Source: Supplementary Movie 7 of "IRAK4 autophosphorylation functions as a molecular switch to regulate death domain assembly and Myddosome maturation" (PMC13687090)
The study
The Myddosome is a signalling complex of MyD88 and IRAK kinases that forms downstream of the IL-1 receptor. The authors film tagged components in living EL4 cells (mouse) placed on supported lipid bilayers carrying IL-1β, and test what the IRAK4 kinase domain and its activity do in assembly.

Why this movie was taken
It compares three human IRAK4 variants in EL4 cells lacking MyD88, IRAK4 and IRAK1 (3xKO), given back human MyD88, IRAK4-GFP and IRAK1-mScarlet. Top row: normal IRAK4. Middle: D329A, kinase-inactive. Bottom: D329A plus E-loop, in which activation-loop serine/threonine residues are replaced by glutamic acid to mimic phosphorylation. Left column: IRAK4; centre: IRAK1 (both inverted grey, dark = more signal); right: merge, IRAK4 green, IRAK1 magenta. TIRF microscopy shows signal near the bilayer. MyD88 is not shown. Frames 3 s apart, printed clock 0 to 600 s. The red scale bar's length is not given for the movie; whether contrast is matched between rows is not stated.

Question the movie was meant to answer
In each row, how do IRAK4 and IRAK1 signals change over time, and do they coincide?

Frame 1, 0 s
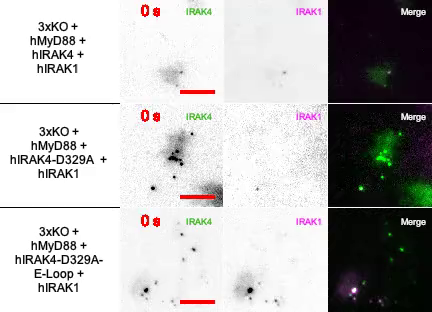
The IL-1 receptor on each EL4 cell binds IL-1β tethered to the bilayer, and MyD88 then gathers under the engaged receptors. In other work, MyD88 death domains stack into an oligomer that adds IRAK4 and then IRAK1, and crowded IRAK4 molecules phosphorylate one another's activation loops. A punctum here is therefore probably an assembly at the contact, while the haze is unassembled protein near the membrane. MyD88 is unseen, so its presence is inferred. The comparison asks whether IRAK1 loading needs IRAK4 catalysis, or only an IRAK4 that carries the charge of a phosphorylated loop.

Assembly has already begun in all three rows. The normal-IRAK4 cell makes a small contact with diffuse IRAK4 and one clear punctum at its edge that also holds IRAK1. The D329A cell has many strong IRAK4 puncta, so IRAK4 clusters without catalytic activity, yet those beneath the cell show no distinct IRAK1; only an isolated punctum outside the footprint has a faint match. In the E-loop row, a large assembly under the cell contains both kinases, whereas several IRAK4 puncta away from it lack obvious IRAK1. Puncta outside footprints may be material left on the bilayer. Contrast may differ between rows, so intensities cannot be compared directly.

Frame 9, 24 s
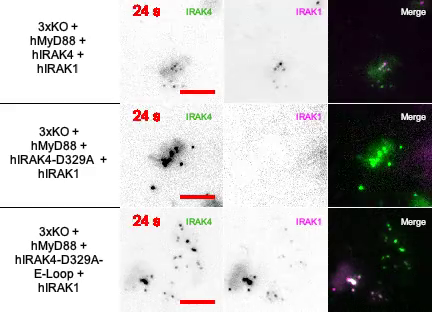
Normal IRAK4 and the E-loop mutant both nucleate new assemblies, and IRAK1 joins many of them. The normal cell goes from one clear punctum to several by 9–12 s, most positive for both kinases. Any lag between them is therefore short, although one punctum becomes relatively IRAK1-rich by 21–24 s.

D329A IRAK4 puncta beneath the cell grow and crowd together without detectable IRAK1, and the isolated faint match is gone by 9 s. This fits clustering without IRAK1 loading, but the cell also lacks visible IRAK1 haze, so low expression remains possible.

In the E-loop row, an IRAK1-rich punctum with little IRAK4 appears beside the large assembly by 9 s, approaches it and is no longer separate by 21 s, probably through coalescence. The outlying IRAK4 puncta multiply and several gain faint IRAK1, so they more likely mark a second cell's contact than leftover material. Phosphomimetic charge thus appears compatible with IRAK1 loading without catalysis.

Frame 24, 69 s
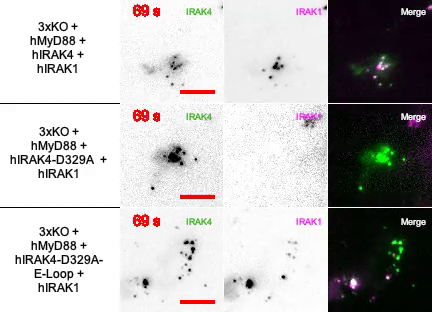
In all three rows the assemblies are now maturing and drawing together, but only two of them accumulate IRAK1. In the normal-IRAK4 cell, IRAK1 builds up in the central puncta while IRAK4 there changes less, so recruitment probably continues after nucleation. The cell also extends a lobe of diffuse IRAK4 without puncta.

D329A IRAK4 assemblies, first strung in a row, merge by about 48 s into one central mass with a few satellites. IRAK1 appears on the mass only as a faint speck at 54–57 s, so clustering and coalescence do not need IRAK4 catalysis but bring no lasting IRAK1. An IRAK1-positive patch with no clear IRAK4 appears at the field edge, showing the channel can detect signal but not that this cell expresses IRAK1.

In the E-loop row, the large dual-positive assembly compacts. Several faint puncta between the cells give way to one IRAK1-rich punctum, probably by fusion. The neighbouring IRAK4 puncta grow and bunch together yet hold only faint IRAK1. Diffuse IRAK1 lies beneath the first cell but is not detectable around the second, so the second probably has less IRAK1 to recruit.

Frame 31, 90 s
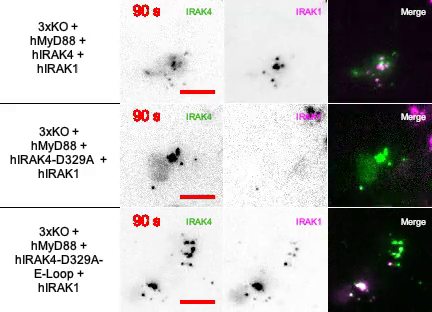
Assemblies keep moving inward and fusing in all three rows. In the normal cell the central puncta merge and continue to gain IRAK1, while IRAK4 in them holds or rises slightly above the surrounding haze. The diffuse lobe reaches farther, and IRAK4 concentrates at its tip by 87–90 s without clear IRAK1, perhaps the start of a new assembly.

The D329A cell spreads a sheet of diffuse IRAK4 toward its outlying punctum, while its central mass compacts, apart from a single brief IRAK1 speck still without IRAK1. The outlying punctum, now at the sheet's edge, shows weak, fluctuating IRAK1 from 84 s, clearer by 90 s. IRAK1 loading without catalysis may therefore be rare rather than absent. Faint IRAK1 haze beside the mass lies off this sheet, so it probably belongs to another cell.

In the E-loop row, the large dual-positive assembly shifts and elongates. The second cell's IRAK4 puncta fuse, the IRAK1-rich punctum is drawn toward them, and one gains IRAK1, supporting slow loading there.

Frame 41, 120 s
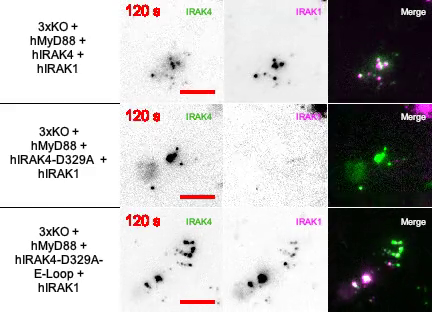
Normal IRAK4 now shows one assembly from its start. The IRAK4 gathered at the tip of the cell's lobe sharpens into a punctum by 93 s with IRAK1 still undetectable; IRAK1 appears at 96 s, already at about half its later level, and is strong by about 108 s. IRAK1 therefore follows IRAK4 here by roughly 3–9 s, as expected if it loads onto a MyD88–IRAK4 core. In other EL4 cells IRAK4 and IRAK1 most often join about 8 and 18 s after MyD88 appears (PMC8105725). The central puncta keep both kinases above a thinning haze.

The D329A mass compacts with no sustained IRAK1. The outlying punctum keeps faint IRAK1 through almost the whole interval, although far less than its IRAK4, so loading without catalysis can last tens of seconds but stays weak. The IRAK4 sheet draws away from the mass, so it may be a separate lobe or another cell.

In the E-loop row, the large assembly rounds up and moves toward the second cell, and the satellite beside it grows in both kinases. The second cell adds small puncta, several with faint IRAK1, so loading continues without catalysis.

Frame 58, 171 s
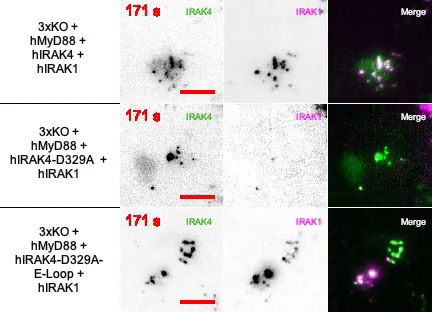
Assemblies are still forming where IRAK1 loads well. Under normal IRAK4, the diffuse contact broadens again from about 144 s, so the earlier thinning was probably a change in membrane contact. New puncta fill the area between the lobe tip and the centre. Several carry IRAK1, while others are still mainly IRAK4, perhaps younger. At the lobe tip IRAK4 dips toward the haze at about 138 s and recovers by 150 s while IRAK1 stays strong, so IRAK1 can persist while visible IRAK4 fluctuates.

The D329A mass changes little, although its satellites become more distinct. IRAK1 in the outlying punctum is undetectable after about 126 s, then returns at 171 s. IRAK1 also collects faintly beside or on the farthest satellite from about 123 to 147 s, near the haze thought to belong to another cell, and a speck stays on the mass from 159 s. Loading without catalysis thus looks weak and intermittent at several assemblies.

In the E-loop cell, new puncta appear around the satellite and gather into a second strong IRAK1 mass. IRAK4 in the main assembly looks smaller while IRAK1 stays high. The second cell's IRAK4 puncta consolidate into an arc with only modest IRAK1, so loading differs between cells carrying the same mutant.

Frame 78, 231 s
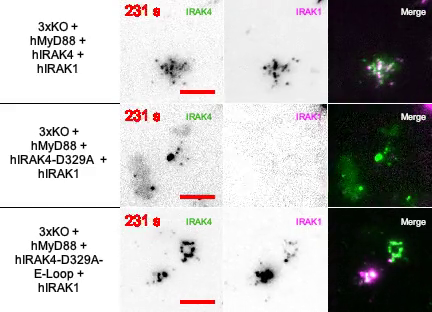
Assemblies are now being gathered together more than they are being added. The normal-IRAK4 cell retracts its diffuse lobe, and the lobe-tip assembly travels inward with it, so membrane or cortical movement is probably carrying the puncta. They stay dual-positive and IRAK4 becomes more punctate, while IRAK1 spots look slightly smaller, perhaps because contact is changing.

The D329A mass rounds up further. The IRAK1 speck on it lasts to about 183 s and flickers once more at 192 s, while the outlying punctum keeps faint IRAK1 until about 213 s and then loses it, although its IRAK4 remains as the diffuse sheet spreads around it and gains faint new puncta. These stays of tens of seconds show that loading without catalysis is possible but not sustained. A separate IRAK1 spot at the sheet's outer edge from 177 to 207 s has only a momentary IRAK4 neighbour, so it is not clear loading. Another diffuse contact, glimpsed earlier, broadens beyond the satellites by 180 s.

In the E-loop row, the two IRAK1 masses meet and become one, while IRAK4 within it remains in distinct puncta. The second cell's IRAK4 arc nearly closes into a ring. IRAK1 stays modest there except at the end facing the first cell, so growing IRAK4 clusters alone does not ensure strong loading.

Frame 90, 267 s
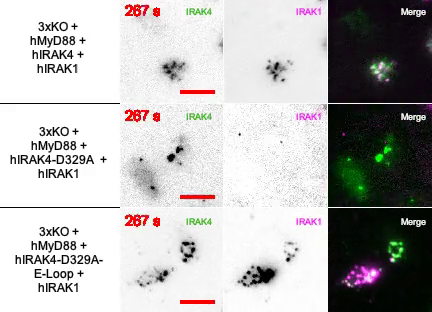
The E-loop cell resumes assembly at a newly extended contact, so my view that gathering now outweighs addition does not hold there. From about 237 s, puncta appear progressively farther from the IRAK1 mass, on the side away from the second cell. The outermost start with relatively more IRAK4, while those nearer the mass are IRAK1-rich. This gradient fits IRAK4 entering first and IRAK1 loading over seconds, supporting loading without catalysis. The second cell's IRAK4 ring rounds up, its IRAK1 still modest and confined to discrete puncta.

D329A satellites merge into a second strong IRAK4 mass by 261–267 s, and a new punctum forms at the far edge of the diffuse sheet; neither gains lasting IRAK1. IRAK1 touches existing assemblies only briefly: the main mass at 234–240 s and again at 261 s, and the outlying punctum at 243 s, where the match is exact but lasts no more than one time point. A steadier IRAK1 spot from 255 s has no IRAK4 partner, so it is not evidence of loading.

The normal-IRAK4 contact contracts, drawing its dual-positive puncta together while retaining both kinases.

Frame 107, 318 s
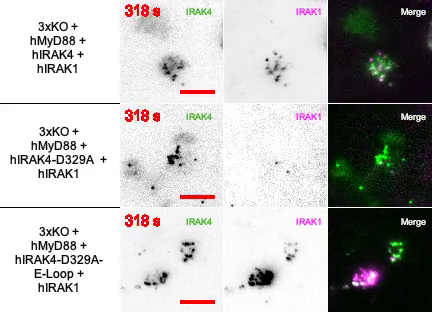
Gathering again dominates over addition in the E-loop cell. Its extended contact retracts, and by 318 s most of the new puncta are packed against the IRAK1 mass, leaving a few small ones outside. A row of those packed along one side holds strong IRAK4 and IRAK1 together, so loading persists through compaction. The second cell's IRAK4 ring opens into separate clusters with IRAK1 still modest, so these rings are probably loose groups of puncta rather than fused structures.

D329A IRAK4 masses join by about 300 s, then turn irregular. A small IRAK1 speck overlies them continuously from 300 to 318 s, and the outlying punctum shows IRAK1 once, at 315 s, so weak loading without catalysis remains possible; most of the IRAK4 still lacks IRAK1. The diffuse sheet withdraws from the outlying punctum, which stays in place, perhaps held by the bilayer.

The normal-IRAK4 contact broadens slightly and its dual-positive puncta spread apart. IRAK1 in them has weakened more than IRAK4, to roughly 60% of its level near 180 s. A neighbouring cell spreads diffuse IRAK4 with no lasting puncta yet, so contact alone does not quickly produce assemblies.

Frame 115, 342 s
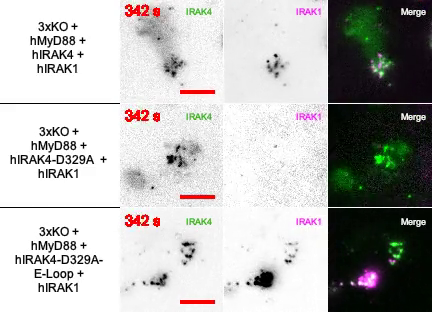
Contacts spread again in the normal-IRAK4 and D329A rows. The diffuse IRAK4 sheet I assigned to a neighbour extends until it meets the dual-positive cluster by about 333–342 s, so it may be a lobe of the same cell. At 342 s it has a sharp IRAK4 punctum without clear IRAK1, possibly a new assembly. Along its flank, faint IRAK1 puncta appear from about 330 s with little matching IRAK4, so the two kinases are not yet paired there. The older cluster keeps both.

The joined D329A mass loosens into separate clusters and puncta as diffuse IRAK4 broadens beside it, so these assemblies had probably gathered rather than fused. The IRAK1 speck over the mass lasts to about 327 s, nearly half a minute in all, then disappears; another appears at the mass's upper edge from 333 s, off the strongest IRAK4. IRAK1 loading without catalysis thus remains sparse and short-lived at best. The outlying sheet rounds up and loses its own puncta.

In the E-loop cell, the IRAK1 mass compacts while a string of dual-positive puncta forms away from it, either newly assembled or drawn out. The second cell's loose ring changes little.

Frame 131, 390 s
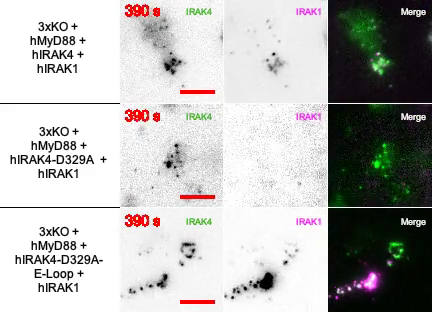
Normal IRAK4 seeds a second generation of assemblies in the lobe. The lone sharp punctum there at 342 s is gone by about 350 s, so it was short-lived, but several IRAK4 puncta emerge from about 366 s, and small IRAK1 puncta become more numerous across the same area; by 390 s about half of the IRAK4 puncta have one. This supports the lobe being competent contact that needed time to nucleate. In the older cluster IRAK4 stays strong while IRAK1 weakens in all but one punctum. Loss of contact would dim both, so IRAK1 may be leaving or bleaching.

D329A assemblies disperse further, into one strong IRAK4 focus and smaller puncta. An IRAK1 speck flickers on that focus between 348 and 363 s and does not return. The outlying diffuse contact withdraws by about 375 s, and IRAK4 puncta gather at another contact near the field edge. An IRAK1 speck there at 390 s is too faint and brief to show loading.

In the E-loop row, the dual-positive string lengthens and gains puncta beside the persistent IRAK1 mass, favouring new assembly, though some may be drawn out. The second cell's IRAK4 closes into a ring again while its IRAK1 weakens, except in the IRAK1-rich end nearest the first cell.

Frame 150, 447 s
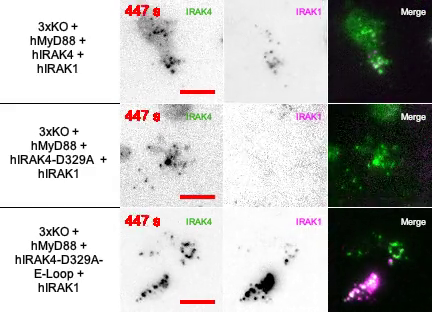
Assemblies keep nucleating in the normal-IRAK4 and D329A rows and beside the second E-loop cell, but IRAK1 still follows only some of them. In the normal-IRAK4 lobe, IRAK4 puncta sharpen and multiply to about ten, clearest by 447 s, while only about a third have an IRAK1 partner. The older cluster now loses IRAK4 as well as IRAK1, so reduced contact, disassembly or bleaching could all contribute.

The D329A cell extends a contact to one side from about 420 s, adding IRAK4 puncta around its persistent focus. An IRAK1 spot stays on that focus from about 411 to 420 s and is gone by 423 s, fitting transient loading without catalysis. Another diffuse IRAK4 contact broadens at the field edge with faint IRAK1 haze by 447 s, hinting that some D329A cells express IRAK1.

In the E-loop cell, the dual-positive string draws in gradually toward the IRAK1 mass, still extended at 420 s and shorter by 447 s, and its puncta keep strong IRAK1. IRAK4 puncta beside the second cell's ring become more prominent with almost no IRAK1, so loading remains cell-dependent.

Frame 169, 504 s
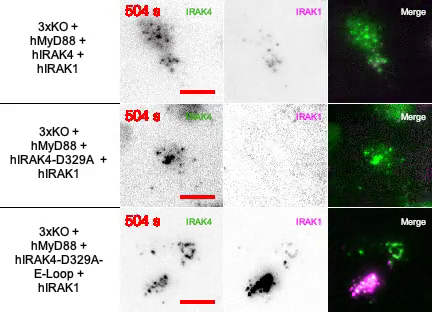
Nucleation and gathering continue side by side, and IRAK1 still does not follow IRAK4 everywhere. In the normal-IRAK4 lobe, IRAK4 puncta spread across the contact and stand out by 495–504 s, yet only a few faint IRAK1 puncta accompany them. The older cluster keeps dimming in both kinases. New IRAK4 puncta argue against a general loss of IRAK4, but IRAK1 could be bleaching, depleted or slow to load.

The D329A cell withdraws its side contact and packs its IRAK4 puncta around the central focus, still without IRAK1, while most outlying puncta disappear. Small IRAK1 specks lie under the diffuse edge contact at 474–486 s without clear IRAK4 puncta, then weaken. They strengthen the hint that this neighbour expresses IRAK1, but do not show loading.

The E-loop cell pulls its remaining string into the IRAK1 mass by 504 s. IRAK4 there stays in separate puncta, so the solid IRAK1 signal may partly reflect display saturation. The second cell's ring persists with weak IRAK1, while nearby IRAK4 puncta reduce to one main punctum, perhaps by fusion.

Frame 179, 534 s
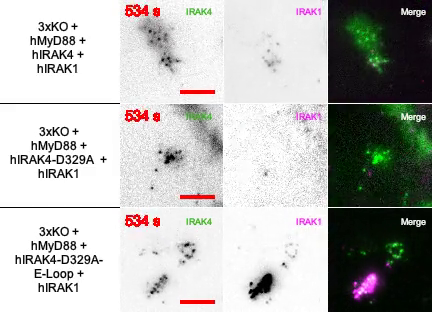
Assembly has largely given way to packing and rearrangement, and IRAK4 clusters still gain IRAK1 unevenly. In the normal-IRAK4 lobe, IRAK4 puncta persist over diffuse signal, but the few IRAK1 puncta farthest from the older cluster fade. The cluster keeps both kinases, with IRAK1 weak, so the lobe has not caught up in IRAK1 loading; bleaching or limited supply remain possible.

The D329A cell packs its puncta more tightly without IRAK1. A small IRAK4 punctum becomes distinct outside it from about 519 s; an IRAK1 speck at 534 s lies beside this punctum rather than on it, so it does not show loading. The neighbour spreads diffuse IRAK4 along the field edge, with faint IRAK1 beneath, further suggesting that it expresses IRAK1.

The E-loop mass narrows while keeping IRAK1 and separate IRAK4 puncta. The second cell's ring resolves into discrete puncta with little IRAK1. The main punctum beside it gives way to several small ones, making my suggested fusion there less likely.

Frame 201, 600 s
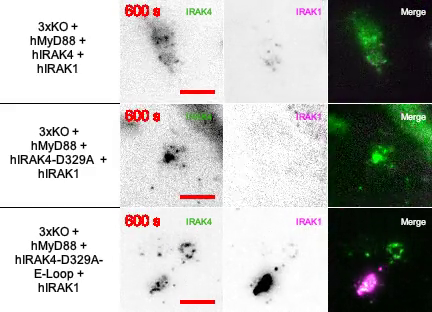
Over the last minute assemblies pack together, and the kinases end the movie paired differently in each row. In the normal-IRAK4 cell, lobe puncta first blur over diffuse signal, then gather into fewer, larger IRAK4 clusters by 585–600 s, and the older cluster dims a little further in both kinases. A bright IRAK1 particle appears abruptly at 576 s beside a steady IRAK1 punctum between cluster and lobe, separates from it and is gone by 585 s, so it is a brief visit rather than loading. The lobe never catches up in IRAK1.

The D329A cell packs its puncta into one dominant IRAK4 focus with satellites, still without lasting IRAK1; the speck beside it is last seen at 537 s, and one on the focus at 552 s is equally brief. Several IRAK1 specks come and go under the neighbour's diffuse IRAK4, which supports IRAK1 expression there. IRAK4 clustering here thus lasts the whole movie without stable IRAK1 loading, although this cell's IRAK1 expression remains unproven.

The E-loop mass draws in its small satellites while IRAK1 stays strong. The IRAK1-rich punctum at the end of the second cell's ring sharpens, pulls away and moves toward the first cell with little IRAK4, while the ring keeps only weak IRAK1. Phosphomimetic charge therefore appears to permit loading without catalysis, but with strong cell-to-cell variation, perhaps reflecting IRAK1 supply.

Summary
IL-1 receptors on EL4 cells engage bilayer-bound IL-1β, and in other work MyD88 then oligomerises, recruiting IRAK4 and next IRAK1 (PMC8105725). MyD88 is unseen here. Normal IRAK4 forms puncta that gain IRAK1: at the lobe tip IRAK4 gathers from 87 s, IRAK1 appears at 96 s and is strong by about 108 s, and the pair persists past 260 s. The contact contracts by 267 s with both kinases retained. From about 366 s a new lobe nucleates about ten IRAK4 puncta with fewer IRAK1 partners, while the older cluster dims, IRAK1 first.

D329A IRAK4 clusters from 0 s, merges by 48 s, loosens around 342–390 s and repacks by 600 s. IRAK1 visits it only faintly, for half a minute or so at a time. Catalysis is therefore dispensable for IRAK4 clustering.

In the E-loop row, one cell loads IRAK1 strongly. Its two IRAK1 masses join by 231 s, new puncta form from 237 s, and the mass persists to 600 s. A second cell arranges IRAK4 into a recurrent ring with modest, later weak, IRAK1. Membrane or cortical movement probably gathers the assemblies.

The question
The movie answers this partly. Normal IRAK4 and IRAK1 coincide in many puncta, with IRAK1 following by about 3–9 s in the one assembly followed from its start, but pairing weakens later: about half of the lobe's IRAK4 puncta at 390 s, a third at 447 s and fewer after 480 s. D329A IRAK4 persists throughout, and IRAK1 matches it weakly and transiently: on the outlying punctum at 84–126 and 171–213 s and in brief flashes (0–3, 243, 315 s), and on the central mass at 159–183, 300–327 and 411–420 s among others. Such specks also occur away from IRAK4, but more than ten times less often per area around the main cell, so they probably reflect unstable recruitment rather than none. E-loop IRAK4 and IRAK1 coincide strongly in one cell (120, 267, 447 s), although IRAK1 outgrows visible IRAK4 there, and only weakly in the other. Phosphomimetic charge thus appears to permit stable loading without catalysis.

IRAK1 expression in the main D329A cell is unproven, but in Supplementary Movie 5 another kinase-inactive IRAK4 (K213A/K214A) forms many puncta over visible diffuse IRAK1 with few, faint IRAK1 puncta, so lack of IRAK1 need not explain the failure. In mouse macrophages, by contrast, blocking IRAK4 activity left Myddosomes intact and more stable in pull-downs (PMC6166714). With few cells and possibly unmatched contrast, the rows cannot be compared quantitatively.

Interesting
Some E-loop assemblies become rich in IRAK1 with little IRAK4, including a punctum that leaves the second cell's ring and moves toward the first cell (9, 69 and 534–600 s). IRAK1 may accumulate beyond its IRAK4 platform, or IRAK4 may leave. Confidence is moderate, because IRAK1 in the large mass is saturated on display. Unsaturated molecule counting and photobleaching recovery of each kinase would test this.

Two E-loop cells load IRAK1 very differently despite large IRAK4 clusters (267–600 s). Diffuse IRAK1 lies under the first cell at 0–120 s but is not detectable around the second early on, so IRAK1 supply probably limits loading; MyD88 level could also differ. Measuring total IRAK1 per cell, or titrating its expression, against loading would test it.

Normal IRAK4's late lobe nucleates puncta that mostly lack IRAK1 (366–600 s), while the older cluster loses IRAK1. That loss starts near 200 s, before the lobe forms, and reaches about a third of its peak by 450 s while IRAK4 keeps about 60%, so draining of IRAK1 into the lobe did not start it. IRAK1 may be bleached, modified and released, or in short supply; in other EL4 cells Myddosome IRAK1 hardly exchanges (PMC8105725), so bleached IRAK1 would not be replaced. Confidence in the mismatch is good, in any cause low. Lower or intermittent illumination, bleaching controls and IRAK1 phosphorylation or degradation assays would separate these.

